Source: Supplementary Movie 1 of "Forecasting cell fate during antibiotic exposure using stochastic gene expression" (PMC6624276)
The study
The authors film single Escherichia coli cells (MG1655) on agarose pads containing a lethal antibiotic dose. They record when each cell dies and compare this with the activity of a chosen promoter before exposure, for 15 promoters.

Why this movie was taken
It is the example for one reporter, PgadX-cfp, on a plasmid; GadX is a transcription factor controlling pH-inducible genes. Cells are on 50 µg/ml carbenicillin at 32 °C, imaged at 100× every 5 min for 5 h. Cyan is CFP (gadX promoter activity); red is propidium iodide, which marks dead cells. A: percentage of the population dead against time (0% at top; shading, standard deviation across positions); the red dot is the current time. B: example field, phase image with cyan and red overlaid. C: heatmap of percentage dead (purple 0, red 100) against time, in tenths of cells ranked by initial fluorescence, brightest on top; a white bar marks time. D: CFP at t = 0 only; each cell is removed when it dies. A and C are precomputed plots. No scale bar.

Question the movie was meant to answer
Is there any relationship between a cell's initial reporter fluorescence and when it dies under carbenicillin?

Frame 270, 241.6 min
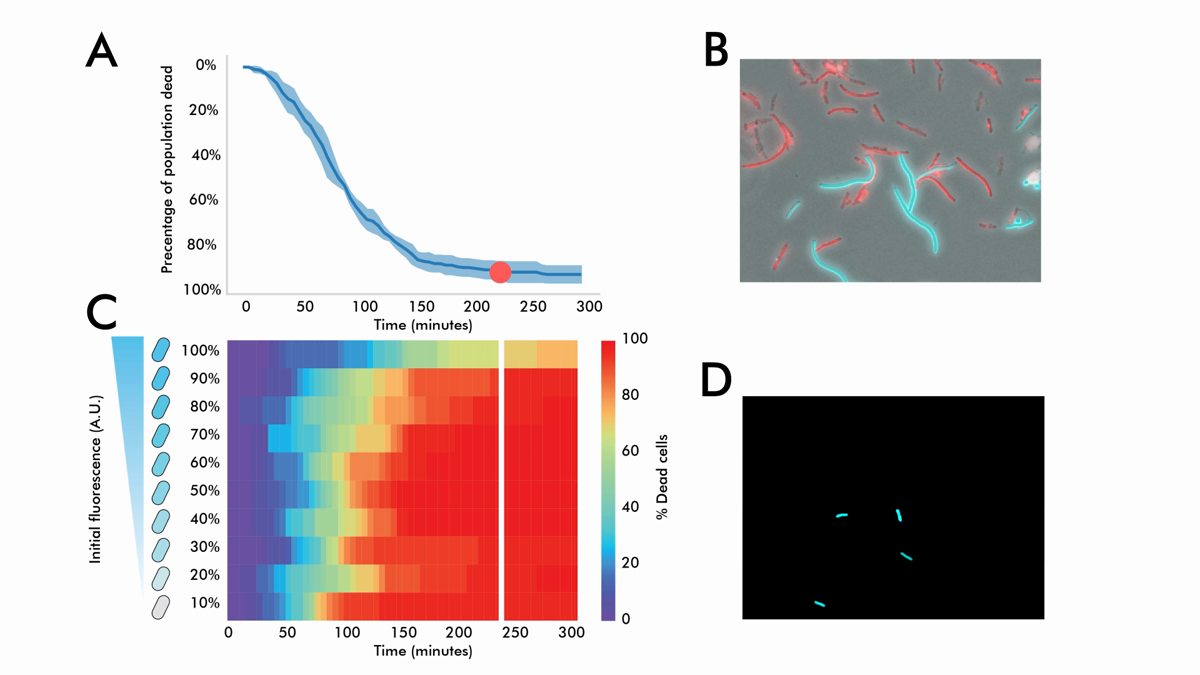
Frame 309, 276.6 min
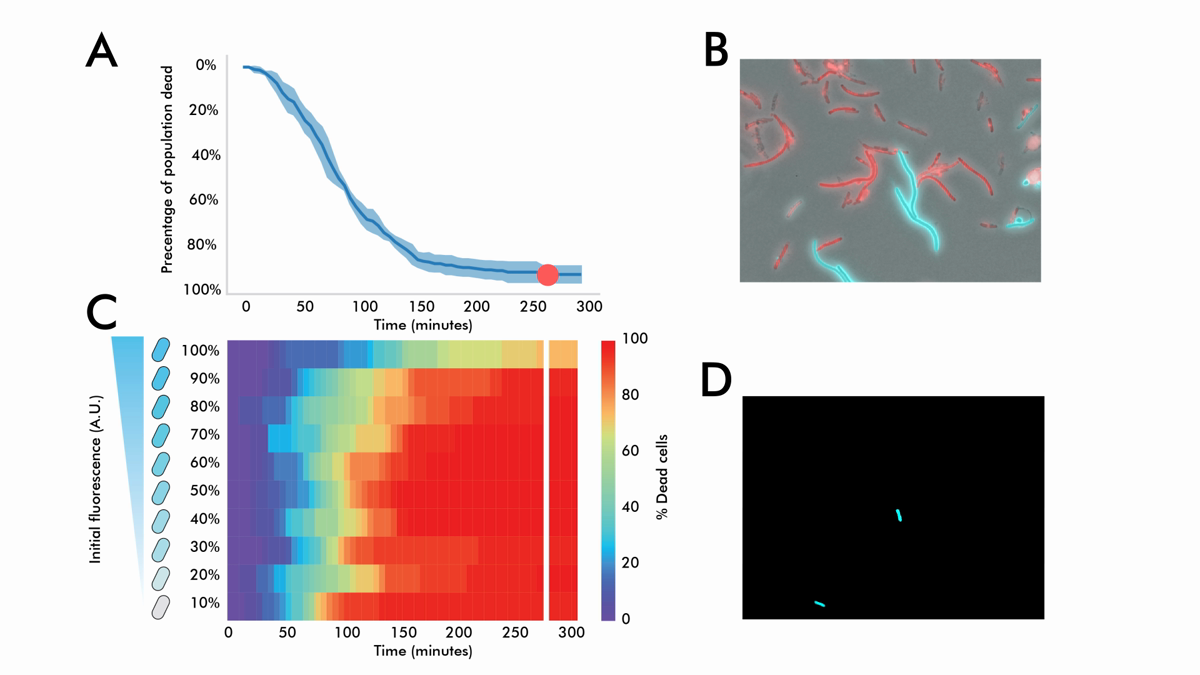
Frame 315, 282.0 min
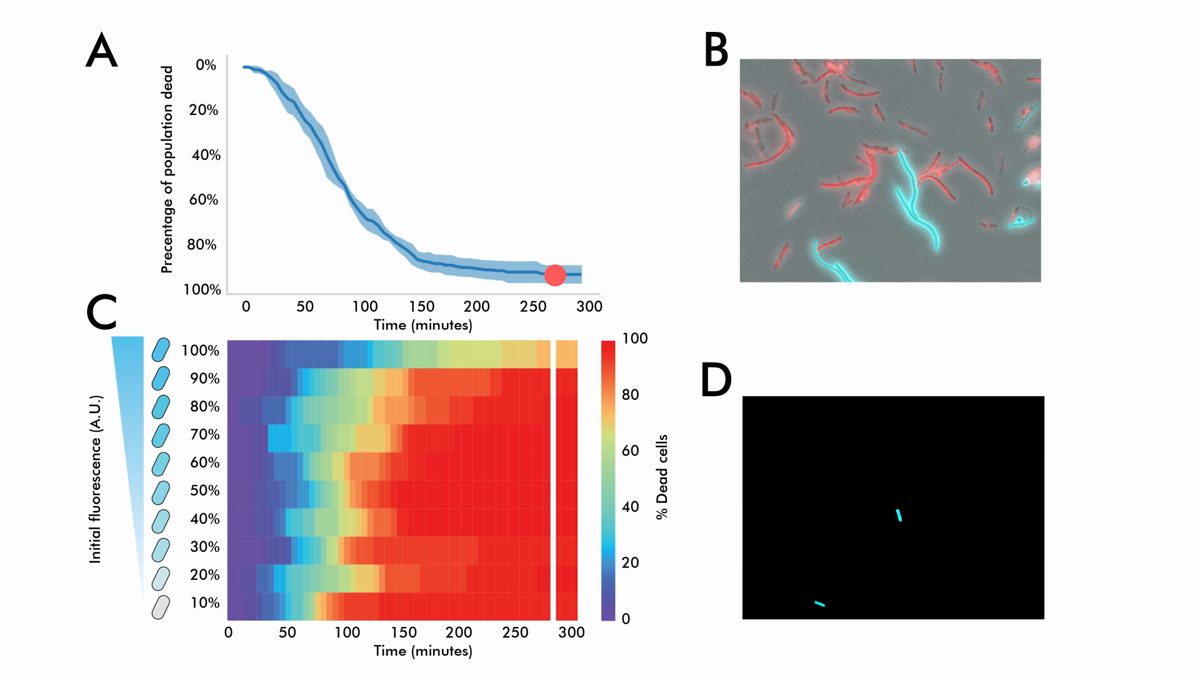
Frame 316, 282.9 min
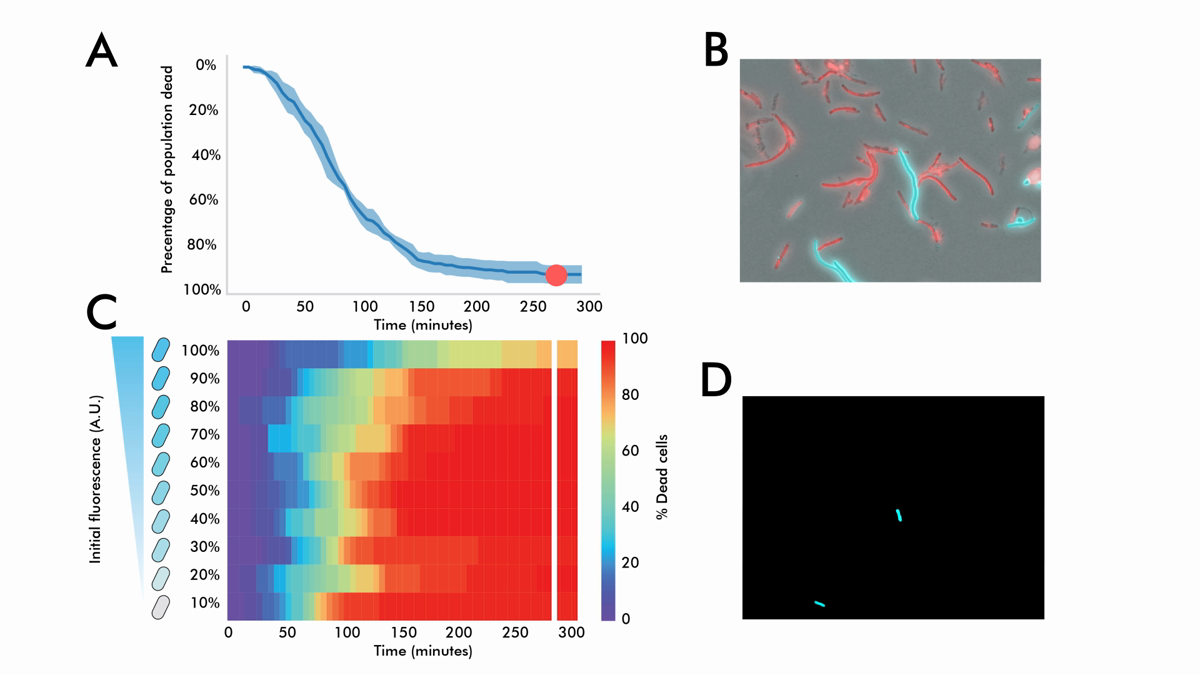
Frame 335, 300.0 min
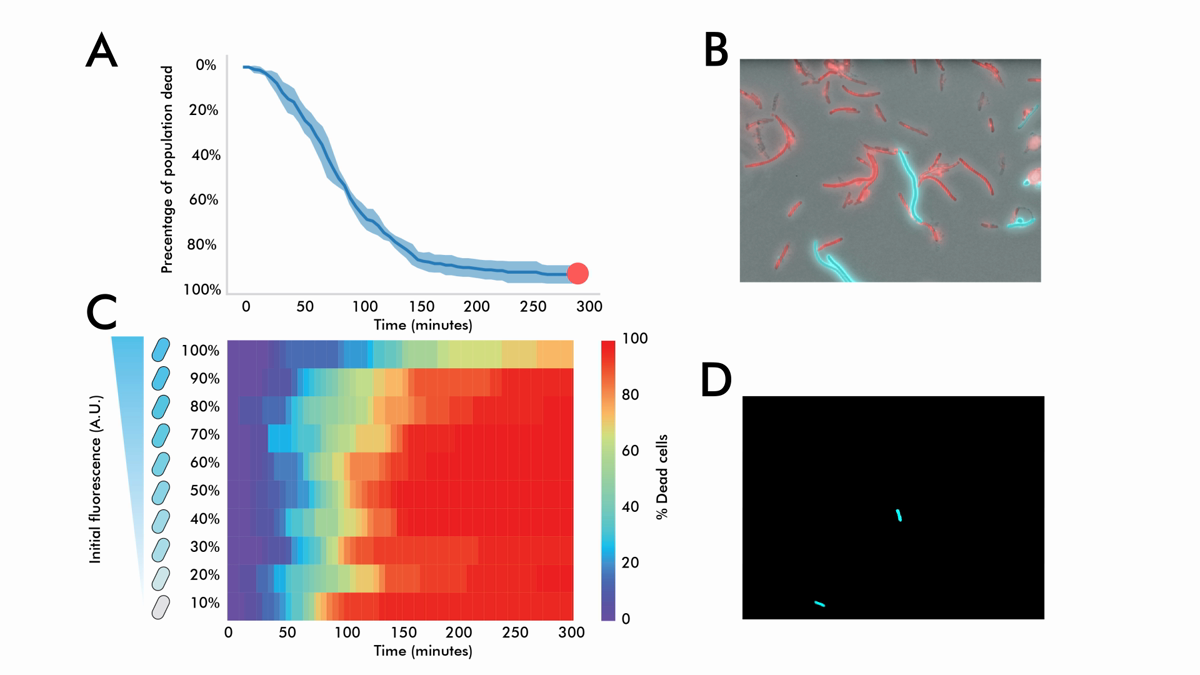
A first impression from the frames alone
Ballooned cells take up propidium iodide yet keep CFP for tens of minutes, the reverse order to the filaments. Seen: the right-edge cells round up at about 230-240 min (label). The lower one then shows dye and CFP together until near the end, its CFP declining only slowly. Other cells on the same pad lose CFP first or exchange the two signals in one step. Inference: these round bodies may become permeable to small molecules while still holding protein, or CFP may be trapped in resealed vesicles beside a dye-stained core. Two opposite orders of leakage would mean that envelope failure has at least two physical modes, possibly linked to whether the cell can balloon.

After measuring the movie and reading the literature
Two swollen dying bacteria leak slowly, not in reverse
Two antibiotic-treated E. coli cells that swelled into balls took up the death dye gradually while still glowing with their own protein for over an hour, but another swollen cell in the same field burst in one step, so swelling alone does not explain it and no reversed order of leakage was seen.

The tests that would settle this cannot be run: the movie is a merged 8-bit image at 5-min intervals, with no second movie. Several measurements also speak against the first reader's wording.

What is seen is narrow. Of 20 automatically detected objects that turn from cyan to red, two, both round bodies at the right edge, hold both colours for about 80 min. They round up at about 215-220 min on the movie's clock. Dye rises with time constants of 12.5 and 9.3 min while cyan falls slowly. In the upper ball both colours fill one disc, so a separate vesicle or live neighbour is unlikely there. The lower ball is cut by the edge and flanked by bright vesicles, so it is weaker. Among the other 18 objects, 13 change within 5-10 min and 5 within 15-25 min. Supplementary Fig. 12 of the source paper shows the abrupt kind.

The reversed order is not supported: neither ball shows it. In the upper ball, and in the best-resolved filament, cyan starts to fall in the same exposure in which red starts to rise.

The link to ballooning is not supported either. A swollen cell at the top left swapped cyan for red in one exposure and fragmented, and a bulged cell also died in one step. An unswollen rod changed slowly, though its focus shifted. One pale body in a crowded cluster may be a third slow case, with both colours from 115 to 165 min.

How much protein remains is uncertain. Pale dye-positive ghosts elsewhere mostly show green levels of 7-26 without clear protein, against 30 in the upper ball and 52 in the lower at 290 min. The levels of 50-90 during dye entry, and the fall after dye has levelled off, still argue that protein was present for much of that time. Bleaching may explain part of the decline.

The best account, an inference, is that a few cells stay closed but leaky while most rupture. Hole size, size selectivity and cause are untested.

Figs 1-3 and Supplementary Figs 10 and 12 do not show or plot this, nor did the text passages read. The nearest paper opened already separates lysed from unlysed dye-positive E. coli after ampicillin; Pseudomonas shows explosive and gradual modes under levofloxacin. What is left as new is the time course in two cells, from one field.

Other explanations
1. Opposite ORDER of leakage: about 5%. 0 of 2 balls show it; 5-min sampling cannot order the abrupt deaths.
2. CFP in separate vesicles or a live neighbour: about 5% for the upper ball (coextensive disc, no bright neighbour); about 50% as a partial contributor in the lower ball. This is the first reader's own refuter, and it is excluded only for 1 of 2 balls, at widefield resolution.
3. Phase or display (loss of dark phase makes residual cyan look bright): about 20% as the whole effect, very likely as part. For: ghost G of 7-26. Against: G 50-90 during dye entry, and a late fall at constant R.
4. Photobleaching, not leak, causes the slow fall in cyan: about 25%. The adjacent vesicle stayed at G 89-94 but is near saturation, so this is a weak test.
5. Aggregated or trapped CFP: about 10%, untested.

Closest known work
NEAREST: PMC9927147 (opened): ampicillin-treated E. coli end either lysed or unlysed with compromised, PI-positive membranes. Same: two kinds of beta-lactam death. Left as new: the time course of dye entry and protein retention in 2 balls.
PMC10896071 (opened): P. aeruginosa under levofloxacin, explosive lysis after spheroplast formation, and gradual loss of membrane integrity by PI. Same: slow and explosive modes. Differs: organism, drug, no CFP.
PMC8372035 (opened): beta-lactam bulging, swelling and explosive lysis in E. coli; no double-positive bodies in the passages read.
PMC12663178 (opened): gradual PI entry into E. coli through long-lived pores, time constant 3.4 min; cavitation, not antibiotic.
PMC4243816 (opened): eGFP with PI as a live/dead pair in E. coli; no slow double-positive phase in the passages read.
PMC12081710 (opened): saccharin bulge-mediated lysis leaving ghosts.
PMC3629094: tried from memory, not available.

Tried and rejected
Whole-field counting of pixels with R and G both high: dominated by the page border and overlapping neighbours. A hand-picked set of ten abrupt deaths with '75% or more in one step': replaced by all 20 automatic objects, where 13 of 18 are abrupt with 66% or more. A clean split of ballooned-slow versus rod-fast: rejected by the swollen cell at (752,134), the bulged cell at (912,128) and the slow rod at (793,208). Integrated G of the upper ball (18.8k to 17.0k across the first dye exposure): only approximate because of phase. The bulged survivor at (1020,215) was never seen to become dye-positive and does not test leak order.

